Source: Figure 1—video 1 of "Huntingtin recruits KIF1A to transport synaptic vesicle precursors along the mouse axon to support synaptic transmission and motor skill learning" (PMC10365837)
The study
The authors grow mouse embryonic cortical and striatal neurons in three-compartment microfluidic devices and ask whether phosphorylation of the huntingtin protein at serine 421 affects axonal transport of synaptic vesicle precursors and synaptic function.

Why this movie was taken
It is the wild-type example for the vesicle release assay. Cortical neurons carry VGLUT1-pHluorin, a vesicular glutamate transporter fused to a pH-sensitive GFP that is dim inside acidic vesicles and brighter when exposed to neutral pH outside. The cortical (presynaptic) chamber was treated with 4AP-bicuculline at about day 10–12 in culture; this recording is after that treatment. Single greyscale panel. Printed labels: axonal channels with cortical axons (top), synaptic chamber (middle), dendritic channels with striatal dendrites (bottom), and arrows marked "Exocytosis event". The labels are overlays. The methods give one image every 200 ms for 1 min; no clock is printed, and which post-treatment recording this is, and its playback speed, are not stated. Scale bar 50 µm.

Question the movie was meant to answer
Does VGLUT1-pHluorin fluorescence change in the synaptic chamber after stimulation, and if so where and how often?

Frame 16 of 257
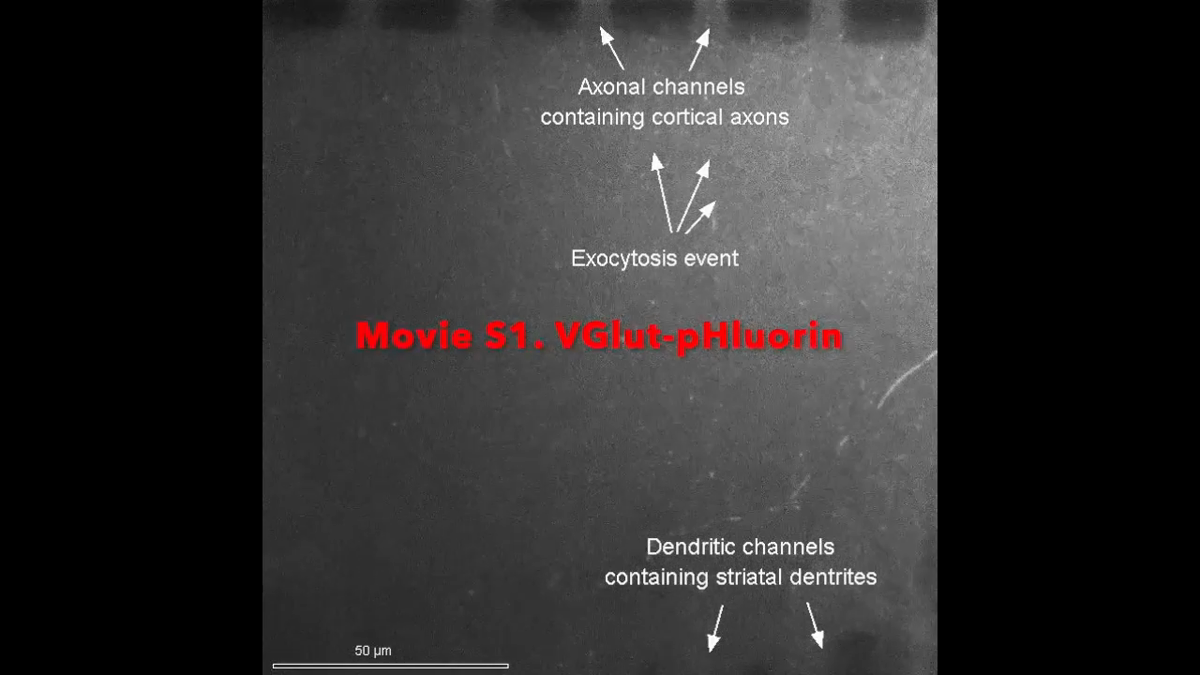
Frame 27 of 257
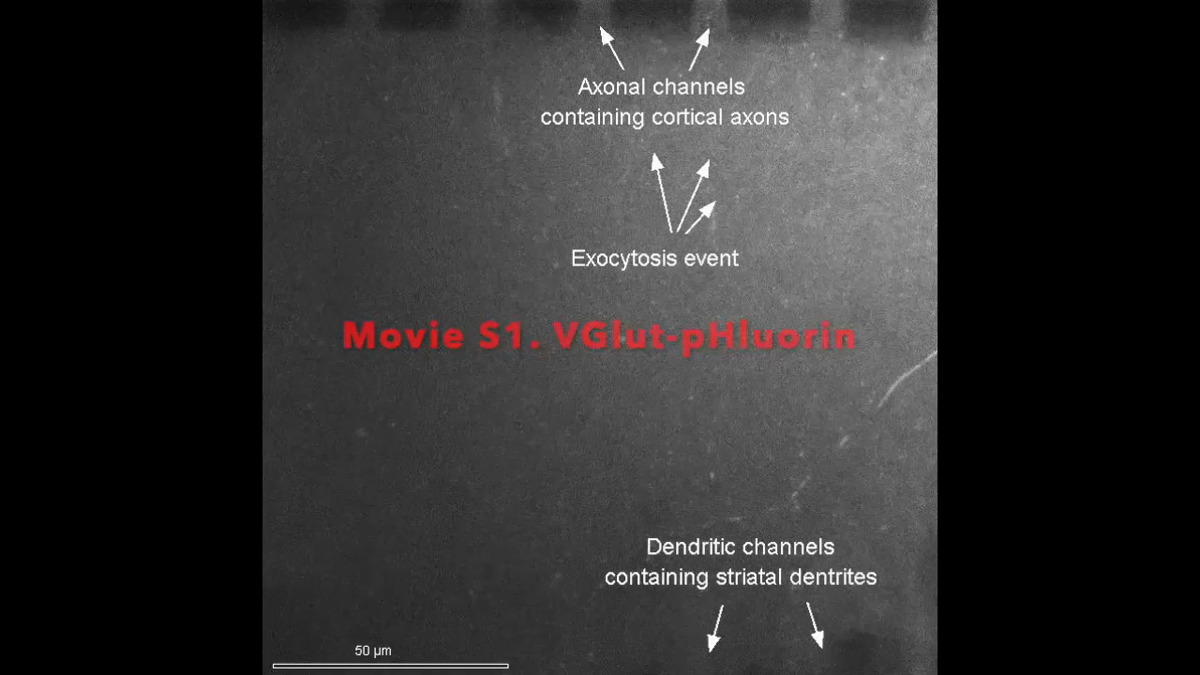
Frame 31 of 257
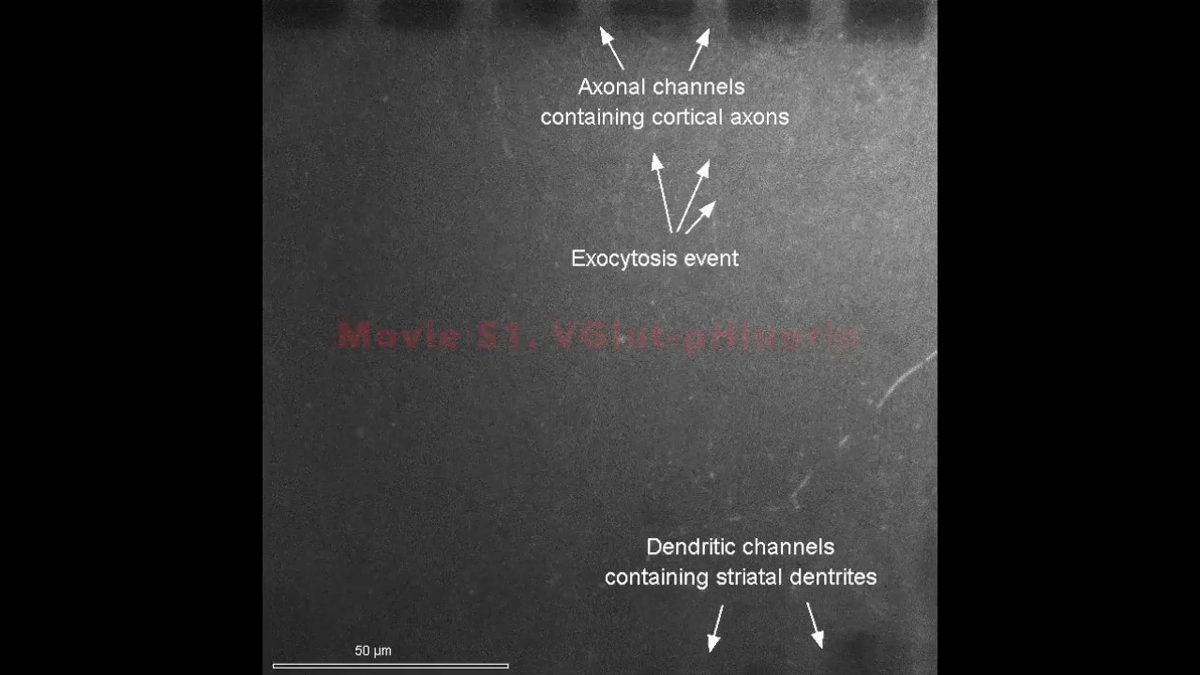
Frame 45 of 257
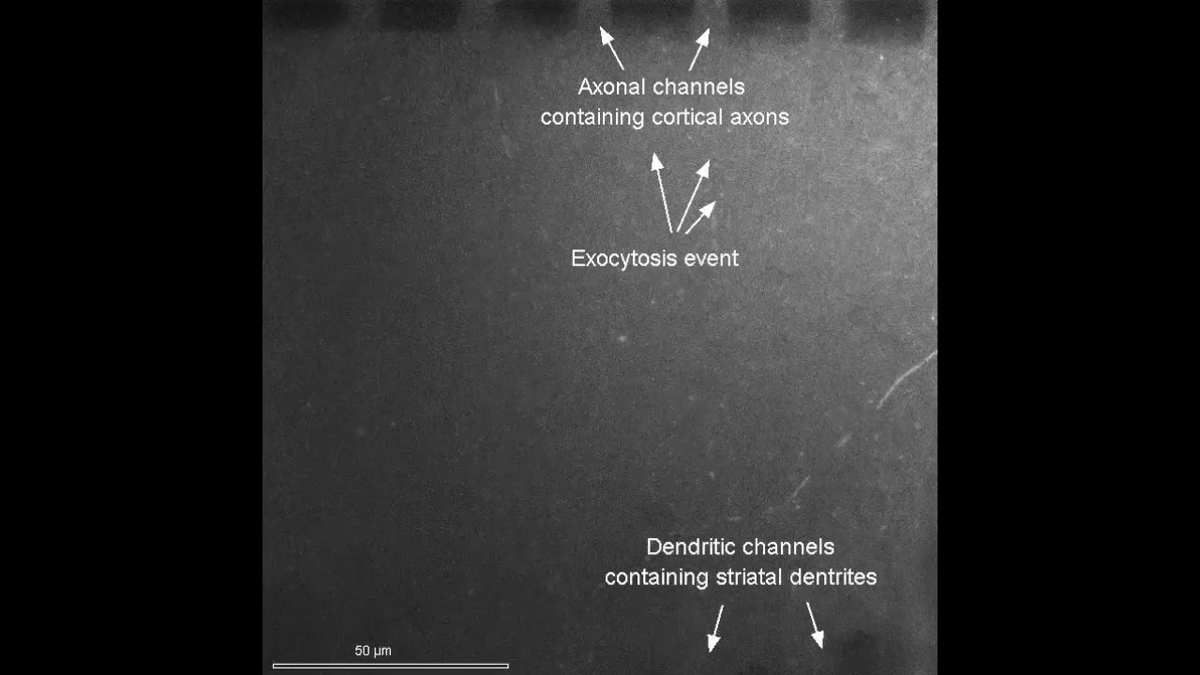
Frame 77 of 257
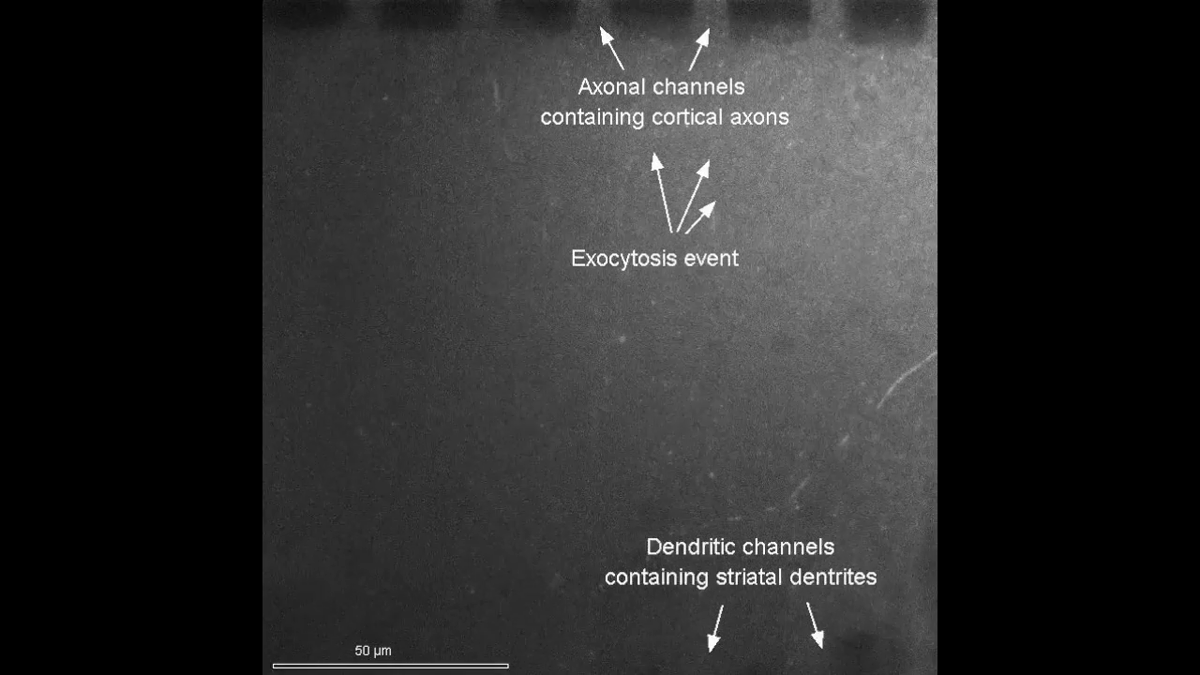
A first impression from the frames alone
Candidate release events end in steps instead of decaying smoothly. The strongest spots switch on in one to three frames, hold a plateau and mostly return to baseline in one or two frames. Established work puts single-vesicle reacidification at about 0.5-1 s, so at the stated 200 ms per image a fused vesicle should fade over several frames. Lateral spread should also be gradual, and no widening is measurable. Inference: the ends could be bleaching or blinking of very few reporter molecules, fast retrieval, or frames dropped or sped up in the published file. Which one applies decides whether spot duration can be read as endocytosis.

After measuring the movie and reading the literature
Most release spots end abruptly, cause untested
In this one film, 58 of 68 cleanly measurable bright spots taken to mark transmitter release went dark within one or two frames instead of fading, but whether the dye failed, a particle left, or the cell took the vesicle back quickly could not be tested.

What cannot be tested comes first. The raw stack, the true frame interval, a second light level, bafilomycin and an untreated field are all missing, so the cause of the abrupt endings stays open. This is one field from one wild-type recording.

The film shows small spots that brighten and go dark where cortical axons meet striatal dendrites. The paper counts such spots as vesicle release. The spots are real: 114 brightening sites against one darkening site. In the strictest set, events of at least four frames away from labels, neighbours and the title, 58 of 68 fall from 70% to 30% of plateau within two frames, 38 of them within one. Seven of 68 end slowly, and of seven spots at the places the first reader named, five end abruptly and two do not.

Known time courses injected into quiet pixels show that the method does not turn slow decays into steps. True steps fit best; half-frame tails are somewhat worse, and tails of two frames or more are far worse. Simulated compression with events as bright as the real ones left tails of 2.5 and 5 frames visibly slow, but some one-frame tails became steps. The real encoder is unknown and leaves a weak three-frame bias in when spots end. So slow fading is excluded for most spots; fading within about a frame is not.

Spots do not widen or move measurably (94 events), and plateaus do not sag on average (15 events). Sites that go dark re-light early in 11 of 155 cases, with fewer at later delays. Bleaching, blinking or detachment of one or few emitters would explain these, and I hold that class at 0.5. Several results do not help it. Duration does not depend on local background or time in the film, most sites never re-light, and repeated release could give the same re-lighting. Release itself is also unproved: onsets show no bursts and few sites carry clear resting puncta.

Fast retrieval stays a serious rival. Published vGlut-pHluorin events can decay with a median of 0.28 s, and others hold a plateau before decaying. The first reader's premise of 0.5-1 s reacidification is therefore too narrow.

The paper plots event number and amplitude only; I found no durations or traces in the passages read. It makes no kinetic claim for this result to overturn. The modest lesson is that spot duration in this movie should not be read as endocytosis.

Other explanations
1. Genuine release with very fast retrieval and quenching, 0.3. For: fixed spots; 18 of 156 sites have >=2 segments against 16 of 675 control sites; 37 C; published spontaneous vGlut-pHluorin decay has median 0.28 s, close to one frame at 200 ms. Against: tail must be about <=0.1-0.2 s if frames are 200 ms, after about 1 s of plateau, whereas those published events have no dwell.
2. Published file sampled more sparsely than stated, 0.15. For: 257 frames rather than 300; interval unknown, so tails in seconds are unknown. Against: no held frames; losing 43 of 300 frames would not hide tails of 0.5-1 s. Heavier subsampling cannot be excluded.
3. Encoder cutting tails, 0.05. For: three-frame phase bias; at heavy compression and low amplitude, simulated falls shorten. Against: with simulated events as bright as the real ones (14-18 units), 2.5-frame tails end in one frame in 0 of 29, 0 of 29 and 1 of 29, and 5-frame tails in 0 of 87, in three settings; 1-frame tails in 7/27, 5/26 and 8/27. The real encoder is unknown and no setting reproduced its low noise correlation (0.01-0.02; nearest 0.08-0.12). Tails of 1 frame or less are therefore not firmly excluded.
4. Sideways movement, <0.05: centre shift 0.36 px; 1 hop candidate against 1-4 in shifted nulls.
5. Noise: excluded by 114 vs 1. Threshold selection: excluded as the sole cause by injections.

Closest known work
Nearest, passages opened: PMC5959719. Same: single vGluT1-pHluorin events with a plateau (dwell) before loss, including ultrafast retrieval of 150-250 ms. Different: loss is described as reacidification decay, boutons are stimulated at known times, and folimycin was used.
PMC4270043, passages opened: spontaneous events decay at once, median 0.28 s, without dwell; upward steps only in folimycin.
PMC5974336, passages opened: TIRF synaptophysin-pHluorin release with lateral spread; none measured here.
PMC3914554, passages opened: VGLUT1-pHluorin with TIRF in astrocytes; no stepwise loss in the passages read.
PMC10875188, PMC8336786: search abstracts only; bleaching steps mark few-molecule fluorescence.
Left as new: only that most measurable spots in this particular assay movie end in a step.

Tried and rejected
Held frames; noise; sideways hopping. Burst synchrony: dispersion 1.67, null 1.06-2.27, no evidence of drug-driven bursts. Resting puncta at sites: contrast 0.25 against jitter limit 0.19, only 20% of 129 clearly positive, weak evidence of boutons. Clustering: nearest neighbour 15.2 px, inside jitter range 13.0-17.4. Early against late duration: no difference. First encoder simulation used events dimmer than real ones, so repeated. A check returned nothing and the global trace in a check failed; neither is used.

